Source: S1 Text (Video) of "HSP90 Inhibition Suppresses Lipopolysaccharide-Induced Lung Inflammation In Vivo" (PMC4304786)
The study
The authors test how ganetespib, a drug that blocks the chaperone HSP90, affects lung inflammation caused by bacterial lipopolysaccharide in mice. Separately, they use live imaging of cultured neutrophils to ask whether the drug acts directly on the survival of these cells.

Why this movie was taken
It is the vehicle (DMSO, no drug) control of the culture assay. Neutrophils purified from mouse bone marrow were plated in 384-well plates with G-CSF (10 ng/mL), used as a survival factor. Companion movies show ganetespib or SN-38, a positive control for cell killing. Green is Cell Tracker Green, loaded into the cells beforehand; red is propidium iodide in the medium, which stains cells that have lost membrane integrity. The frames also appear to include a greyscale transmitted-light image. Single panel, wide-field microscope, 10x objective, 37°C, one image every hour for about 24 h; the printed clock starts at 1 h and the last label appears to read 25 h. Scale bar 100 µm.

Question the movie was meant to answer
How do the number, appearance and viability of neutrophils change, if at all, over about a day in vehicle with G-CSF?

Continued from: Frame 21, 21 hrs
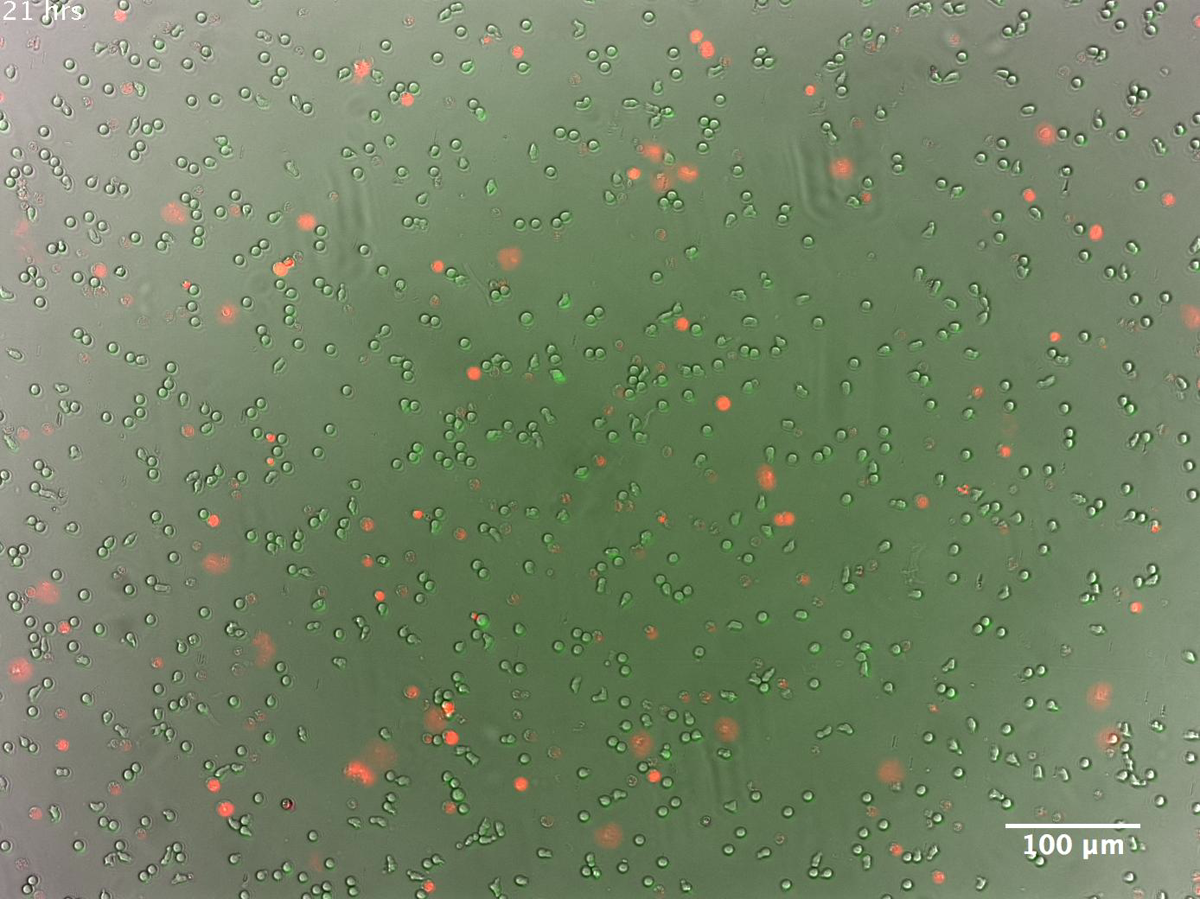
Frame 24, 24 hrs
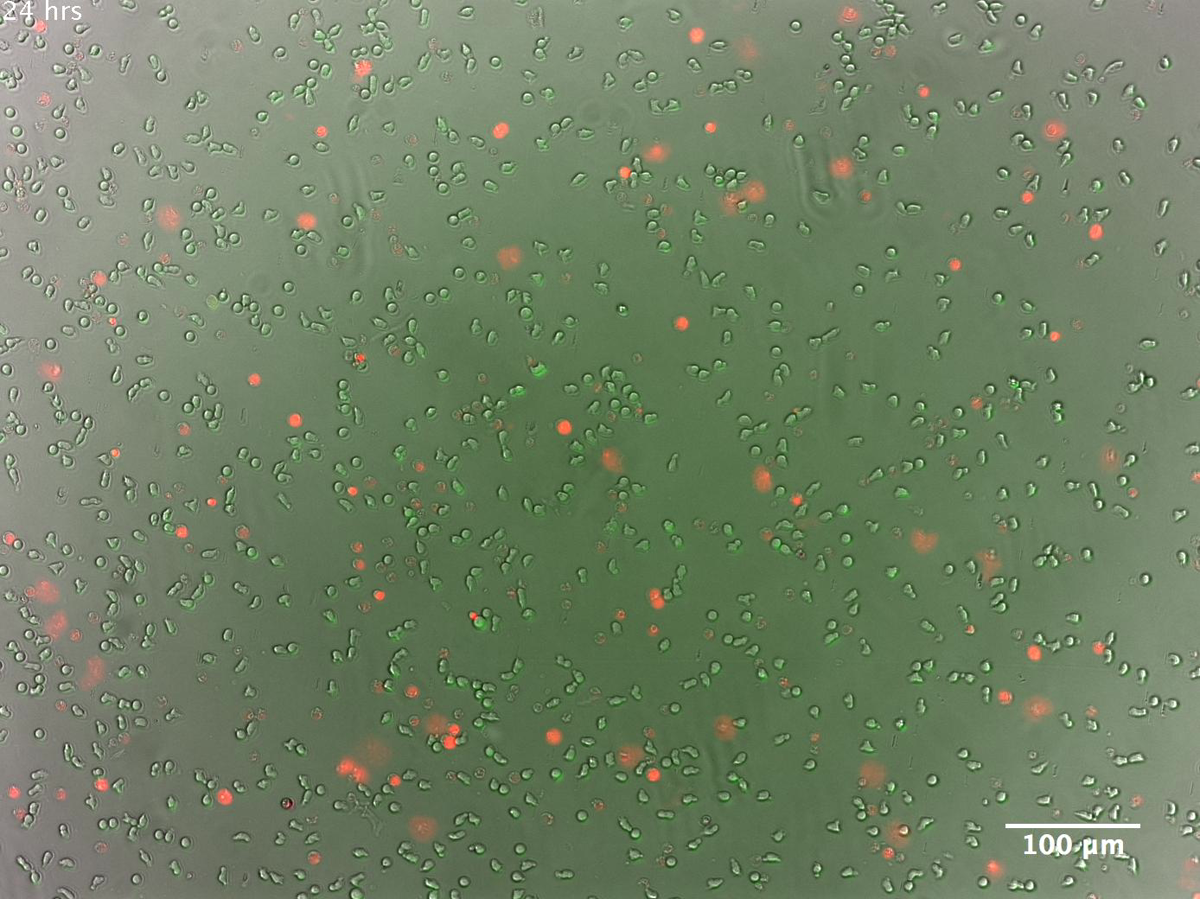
Most living neutrophils switch shape almost in unison. Round cells are still common at 22 h, but by 23 h elongated, tapered or angular cells predominate across the field, and many keep that form at 24 h, mixed with round ones. The fraction of isolated cells clearly longer than wide jumps from about 30% at 20–22 h to nearly 50%. Such shapes fit front-rear polarisation, in which actin pushes the front and myosin contracts the rear. Near-synchrony suggests a shared cue: perhaps a soluble signal such as LTB4 or products of accumulated dead cells, or a change in temperature or medium. The companion ganetespib and GM-CSF wells show no such step at this clock hour, only a gradual drift toward elongated shapes. If all were filmed in one run, that argues for a cue local to this well rather than an incubator-wide change.

Propidium iodide-positive bodies do not surge, so mass lysis is not occurring. Early apoptotic deformation remains possible, but tapered outlines favour activation, and two hours is too short to exclude later death.

Large corpses are displaced more often too: about half shift in each hour from 21 h, against about a third before. This fits more vigorous crawling by the living, and it begins an hour before the shape step. The moves remain independent: two diffuse corpses apparently travel together by over 100 µm between 23 and 24 h, while another close by holds its place.

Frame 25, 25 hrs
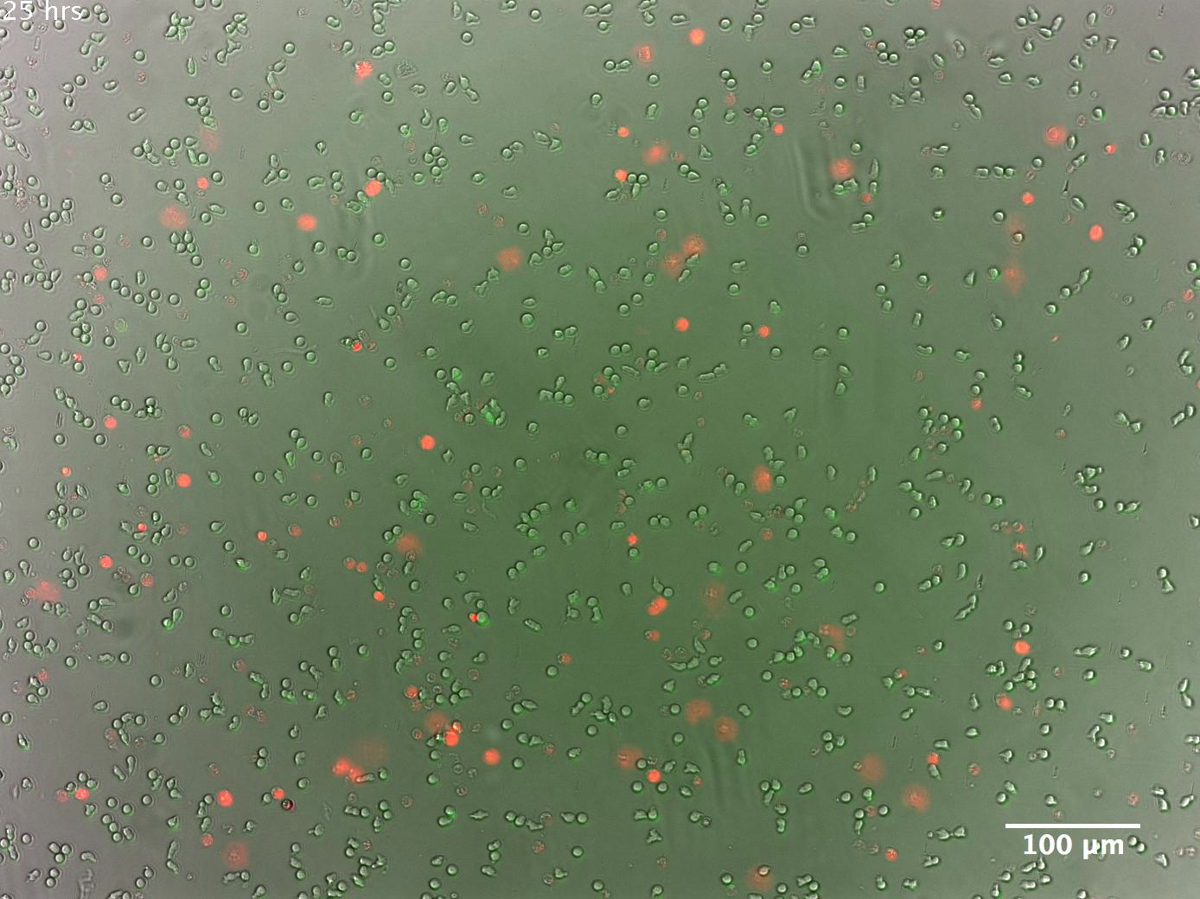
Many of the living neutrophils have rounded up again, so the shape switch of 23–24 h is at least partly reversible. Smooth, round cells are once more prominent across the field at 25 h, mixed with a still sizeable elongated or angular fraction: clearly elongated cells fall from about half of isolated cells to just over a third, still above the earlier level. Propidium iodide-positive bodies show no surge. Apoptotic cells would not be expected to regain smooth outlines while excluding the dye, so this favours transient polarisation, with the actin-rich front probably retracting as a stimulus fades or receptors desensitise. Individuals cannot be followed across the hour, so the recovery is a population-level inference, and a disturbance confined to this well remains possible.

A diffuse pair of corpses apparently shifts about 60 µm while nearby diffuse corpses hold their places, so displacement remains selective.

After a day in vehicle with G-CSF, most visible neutrophils still exclude propidium iodide and regroup. Roughly a fifth fewer intact cells are detected than in the first two hours, a loss that came mostly before 9 h; later death has been slow and partly hidden by fading ghosts. G-CSF's own contribution cannot be measured without a factor-free well.

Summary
Mouse bone-marrow neutrophils are short-lived cells that die by apoptosis unless survival signals delay it. G-CSF supplies one here; in other work it raises the anti-apoptotic protein Mcl-1 in primary neutrophils (PMC5399193). At 1 h, hundreds of mostly round, separate cells exclude propidium iodide. By 3 h they are regrouping, probably by crawling, and keep doing so throughout. Death is concentrated early: propidium iodide-positive bodies rise from about 28 to nearly 50 by 3 h, then double between 4 and 6 h to about 120, at scattered sites. Many of the earliest corpses swell into diffuse clouds wider than a living cell, while later ones are mostly small and speckled, consistent with apoptotic nuclei whose cells lost membrane integrity without phagocytes to clear them. From about 9 h, sparse new deaths are roughly offset by corpses losing stain, so the stained number changes little while ghosts accumulate. Some corpses are displaced individually, probably by living cells. Irregular outlines become slightly commoner at 20–21 h and predominate at 23 h; many cells are round again at 25 h, mixed with a sizeable polarised-looking fraction.

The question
Over a day in vehicle with G-CSF, most neutrophils remain and exclude propidium iodide (compare 1, 15 and 25 h). Intact cells fall by roughly a fifth, mostly in the first 9 h, then hold nearly level; focus changes in the first hours make that figure approximate. Stained bodies reach about 120 by 6 h and stay between about 115 and 140 afterwards. Appearance changes from mostly round to mixed round and elongated late on; Cell Tracker Green weakens, which alone does not indicate death.

The movie answers clearly that there is no mass death: the companion SN-38 well, viewed the same way, loses nearly all intact cells while stained bodies climb to about 700. It shows only partly how many cells survive, because cells can cross the field edge, corpses fade, and early apoptosis excludes the dye. By itself it cannot show G-CSF's contribution or any drug effect.

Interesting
1. Neutrophils change shape nearly together at 23 h and partly round up by 25 h. A shared cue, such as LTB4 or products of dead cells, could polarise them. The ganetespib and GM-CSF wells show no such step at that hour, which argues against an incubator-wide disturbance if they were filmed together. I am confident of the shift, unsure of its cause. Image every minute, log temperature, and block LTB4 receptors.

2. Some corpses travel tens to over 100 µm while neighbours stay put. About a third of large ones shift each hour, rising to about half from 21 h, around when the living cells polarise. Living cells may push or tow them, perhaps through sticky DNA or membrane debris. Selective movement is fairly certain, though identity across hourly gaps and mechanism are not. Image faster, inhibit actin, or add DNase.

3. The dead take two courses. Many early corpses roughly double in width and gain total propidium iodide signal, as if chromatin were spreading out; many later ones fade to ghosts, one dimming in place between 15 and 16 h. Nuclease digestion or DNA leakage could explain the fading, so snapshot counts would understate cumulative death. I am fairly sure of both courses, less of their causes. Track individual corpses through focal stacks, with nuclease inhibition, a NET marker and an annexin V reporter for earlier death.

